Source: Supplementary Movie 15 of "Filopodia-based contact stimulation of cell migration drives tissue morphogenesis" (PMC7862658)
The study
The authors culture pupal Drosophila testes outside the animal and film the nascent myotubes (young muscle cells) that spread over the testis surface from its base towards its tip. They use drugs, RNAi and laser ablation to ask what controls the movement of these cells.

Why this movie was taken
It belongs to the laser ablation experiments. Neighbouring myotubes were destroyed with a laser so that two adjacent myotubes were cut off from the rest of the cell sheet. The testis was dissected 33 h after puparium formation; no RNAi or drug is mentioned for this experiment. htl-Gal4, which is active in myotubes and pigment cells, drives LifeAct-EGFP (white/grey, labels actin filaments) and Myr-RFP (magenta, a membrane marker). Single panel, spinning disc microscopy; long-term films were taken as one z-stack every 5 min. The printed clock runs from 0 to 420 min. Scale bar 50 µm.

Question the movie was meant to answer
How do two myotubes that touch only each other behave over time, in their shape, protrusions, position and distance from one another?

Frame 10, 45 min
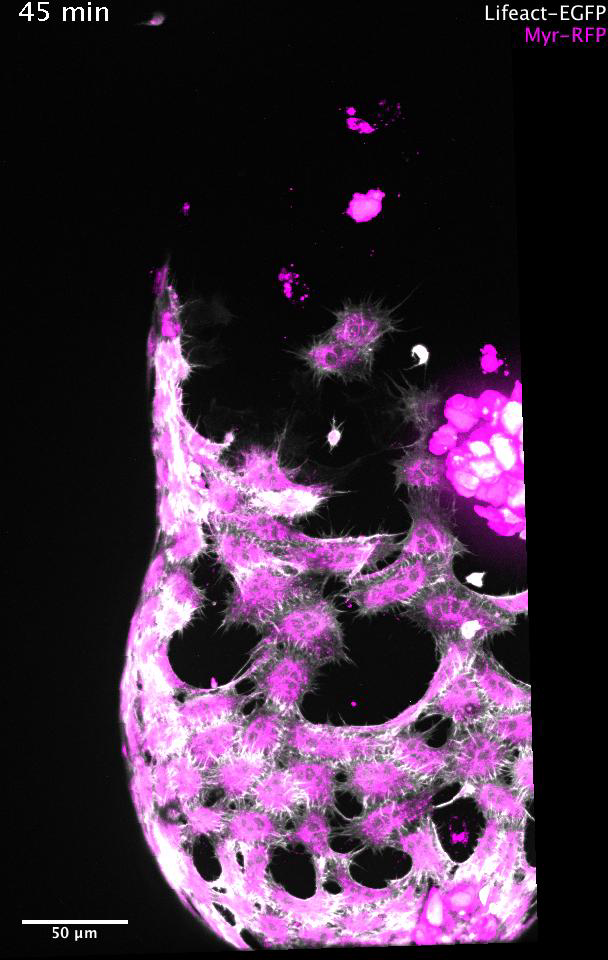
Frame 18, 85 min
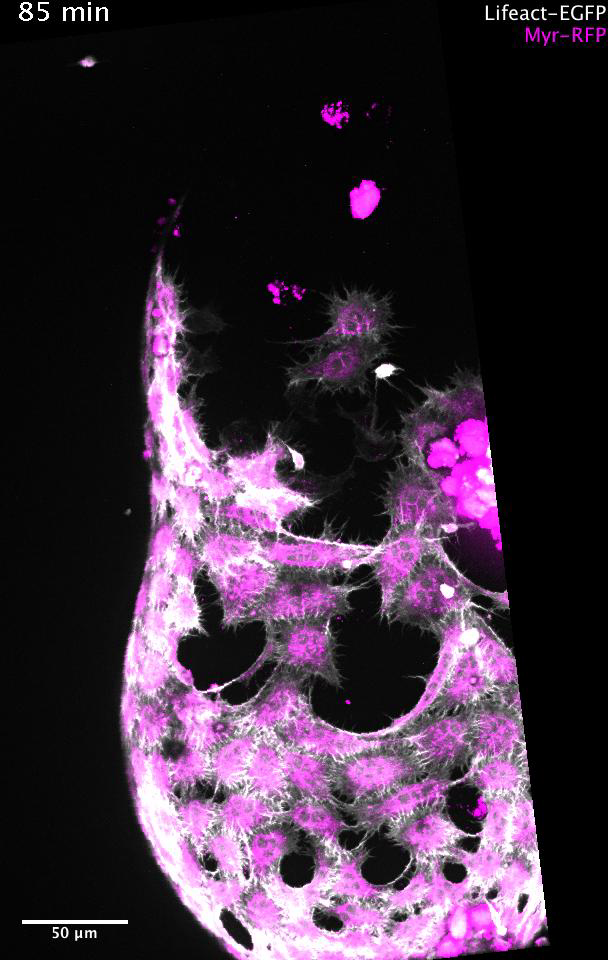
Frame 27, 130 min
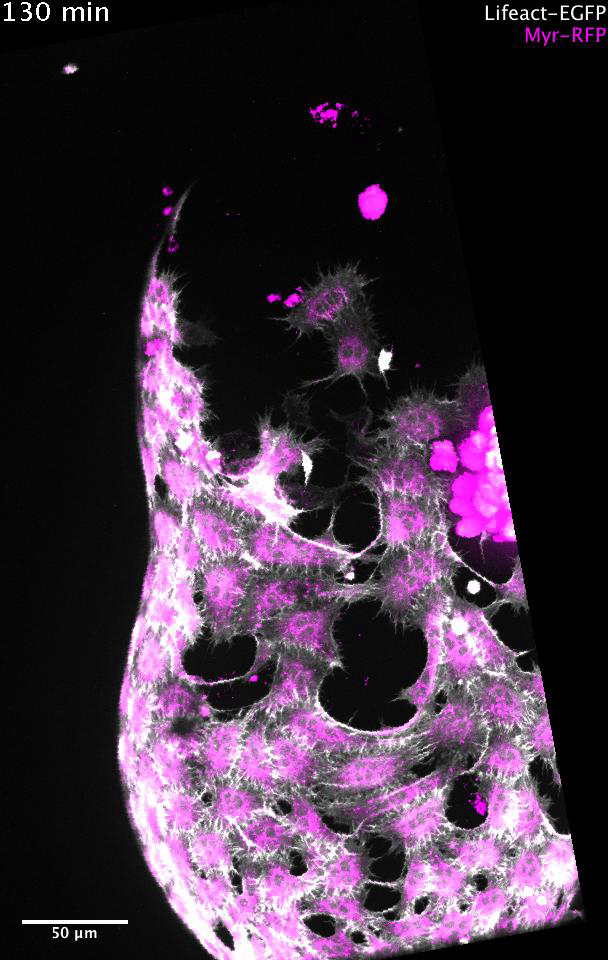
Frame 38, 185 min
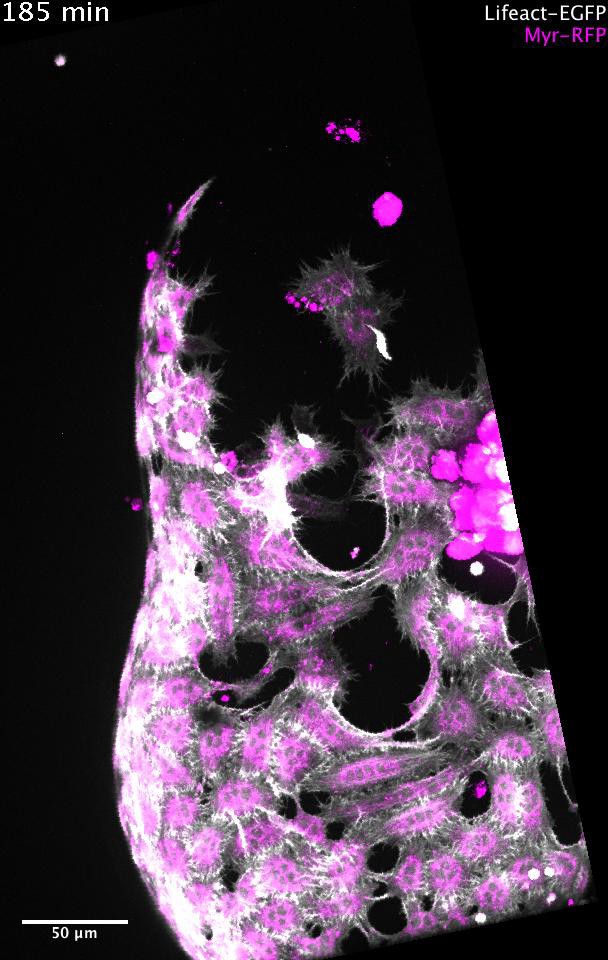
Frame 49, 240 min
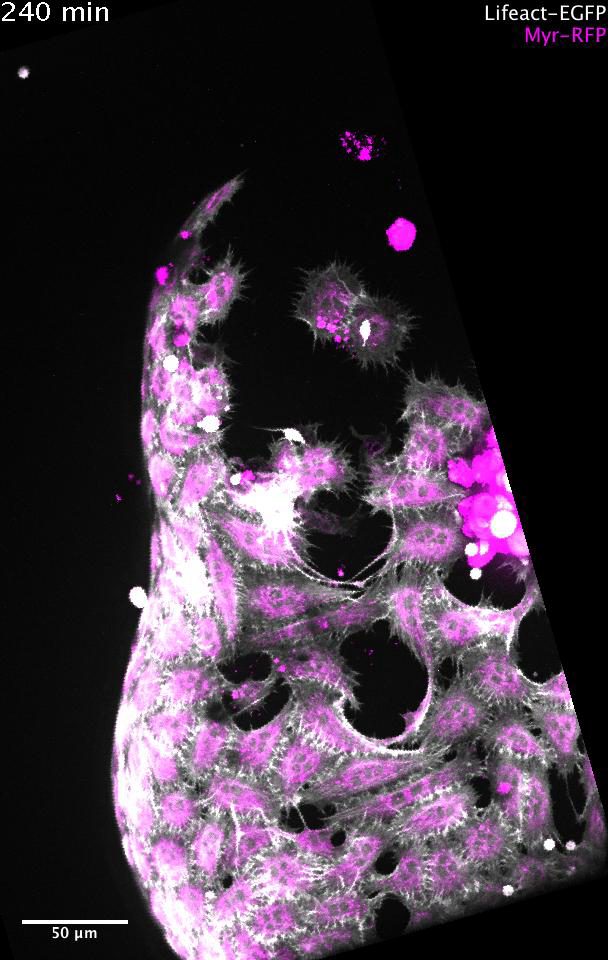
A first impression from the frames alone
The isolated pair turns in one sense by about a quarter turn, then stops at about the time of re-contact. Seen: the line from the basal to the tipward cell swings progressively one way. It is oblique at 45 min, nearly along the testis axis at 85 min, tilted to the other side at 120-155 min, and close to across the axis at 240 min. By eye this is roughly 100 degrees. It then stops or swings back slightly once the column's filopodia reach the basal cell from about 250 min. The notes list these as separate turns, but together they read as one directional rotation. Established: adherent cell doublets in other systems can rotate persistently, with each cell following the other's rear. Inference: contact-dependent protrusion with only one partner may produce circling rather than straight travel, and a third contact may break it. The field itself appears to have been rotated by only about 15-20 degrees during registration, too little to explain the turn.

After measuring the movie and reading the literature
Cut-off muscle cell pair turns over a quarter-turn
In the only isolated pair we could examine, two young muscle cells cut off from their sheet stay joined and turn about each other by roughly 100 degrees in three hours, then stop; cell pairs of another type are already known to circle in culture.

This rests on one pair in one movie. No other opened movie (0 of 3) has a lasting isolated pair, and the sheet control failed its own positive test. Repeat, handedness, cell polarity and the effect of contact are therefore untested.

What is seen: when ablation leaves these two testis myotubes touching only each other, they stay joined and turn around their shared midpoint. At first they are long and lie side by side, and they round up over 45 min. The line joining them then turns counter-clockwise from about 45 deg, through the testis axis at roughly 105 min, to about 150 deg at 240 min. Hand and automatic tracking give 103 and 118 deg for 45-240 min, with 11 of 13 quarter-hour steps in the same sense. The cleanest part, before debris covers the cells, gives about 80 deg.

Image alignment explains only about 14 deg. Residual turning of nearby tissue is small: opposite in the lower sheet and right column, slightly the same way at the left edge. The cells were displaced in opposite sideways directions while both moved about 11 um tipward.

What speaks against a smooth, regulated rotation: the turn nearly pauses at 150-195 min with a small backward step, and after its peak the automatic angle falls back, by 25 deg between 240 and 420 min; the hand track shows no net change then. The stop, at about 220-230 min, coincides with filopodial contact at 220-225 min that lasts from about 235-250 min. But an apparent touch at 110-115 min fell in the fastest phase, and the pause began before the touch at 155-160 min. A causal role for contact is not shown.

The paper says pairs neither separate nor polarise and keep a constant distance. Fig. 5h' shows this pair to 75 min; Fig. 5i and j plot movement direction and distance, which would not reveal this turning. Rotation of the pair was not found in text or supplement.

Circling of joined pairs is known: 57 cancer-cell doublets almost invariably rotated, with reversals, and a model with self-propulsion plus adhesion reproduced it. The simplest account is that this pair did the same; only the setting is new. With about a third of a turn or less, random turning remains a serious rival, and the sign test (p=0.03) was set up after the fact. The useful next step is to plot pair-axis angle for the other ablated pairs behind Fig. 5j.

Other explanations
1. Random turning that happened to run mostly one way, about 28%. For: n=1, the pause, the later drift back. A random-sign test on six 30-min steps gives p=0.03, but step and window were chosen after seeing the movie.
2. Rounding up after ablation and passive pull, about 10%. For: both cells shorten during 0-45 min, so early angles partly reflect shape. Against: most of the turn comes after rounding.
3. Registration or tissue shear, about 3%. About 14 deg of frame rotation; residual tissue turn is small, opposite in the lower sheet and right column but slightly the same sense at the left edge.
4. Swapped identities or debris drawing the centroid, about 2% for the turn as a whole; it does affect angles after 180 min.
5. Inherent handedness (for example myosin 1D), about 2%. One pair cannot test it.
The stop: chance, steric or tether arrest by the column, or debris on the cells cannot be separated.

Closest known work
Nearest: PMC8491951 (opened). 57 MDA-MB-231 doublets almost invariably rotate, with intermittent reversals and a mean period of 305 min; a Potts model with self-propulsion plus adhesion reproduces it. Same: two adherent cells circling while joined. Differs: human cancer cells in culture and up to several turns. What is left as new is only the setting: one fly myotube pair on its organ after ablation, about a third of a turn or less.
PMC7862658 (opened, source): same pair, no rotation reported.
PMC5769643 (opened by keyword): testis myotube migration; no rotation in the passages returned.
PMC9943890 (abstract only): T84 colonies rotate freely; larger groups.
PMC4682055 (abstract only): myosinID-linked left-right movement in fly genitalia; relevant only to handedness.

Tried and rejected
Advected optical flow as a sheet control: dropped, because it recovered only 33 deg of the pair's visible turn of about 100. Its outputs, which do not count: the central 90% of point pairs ranged over about -35 to +41 deg in the main sheet, -20 to +25 in WT and -50 to +31 in N-cad RNAi. Turns over 90 deg were 0.26% of main-sheet point pairs, 0 in WT and 0.02% in N-cad RNAi. It therefore neither supports nor excludes similar turning in an intact sheet.
Movie 12: front cells change neighbours but no lasting isolated pair at coarse sampling. Movie 14: one cell, briefly isolated, no pair axis. Movie 10: no isolated pair.
Six searches on pair or cluster rotation gave one close match; three on testis myotubes gave no rotation report among titles and abstracts.

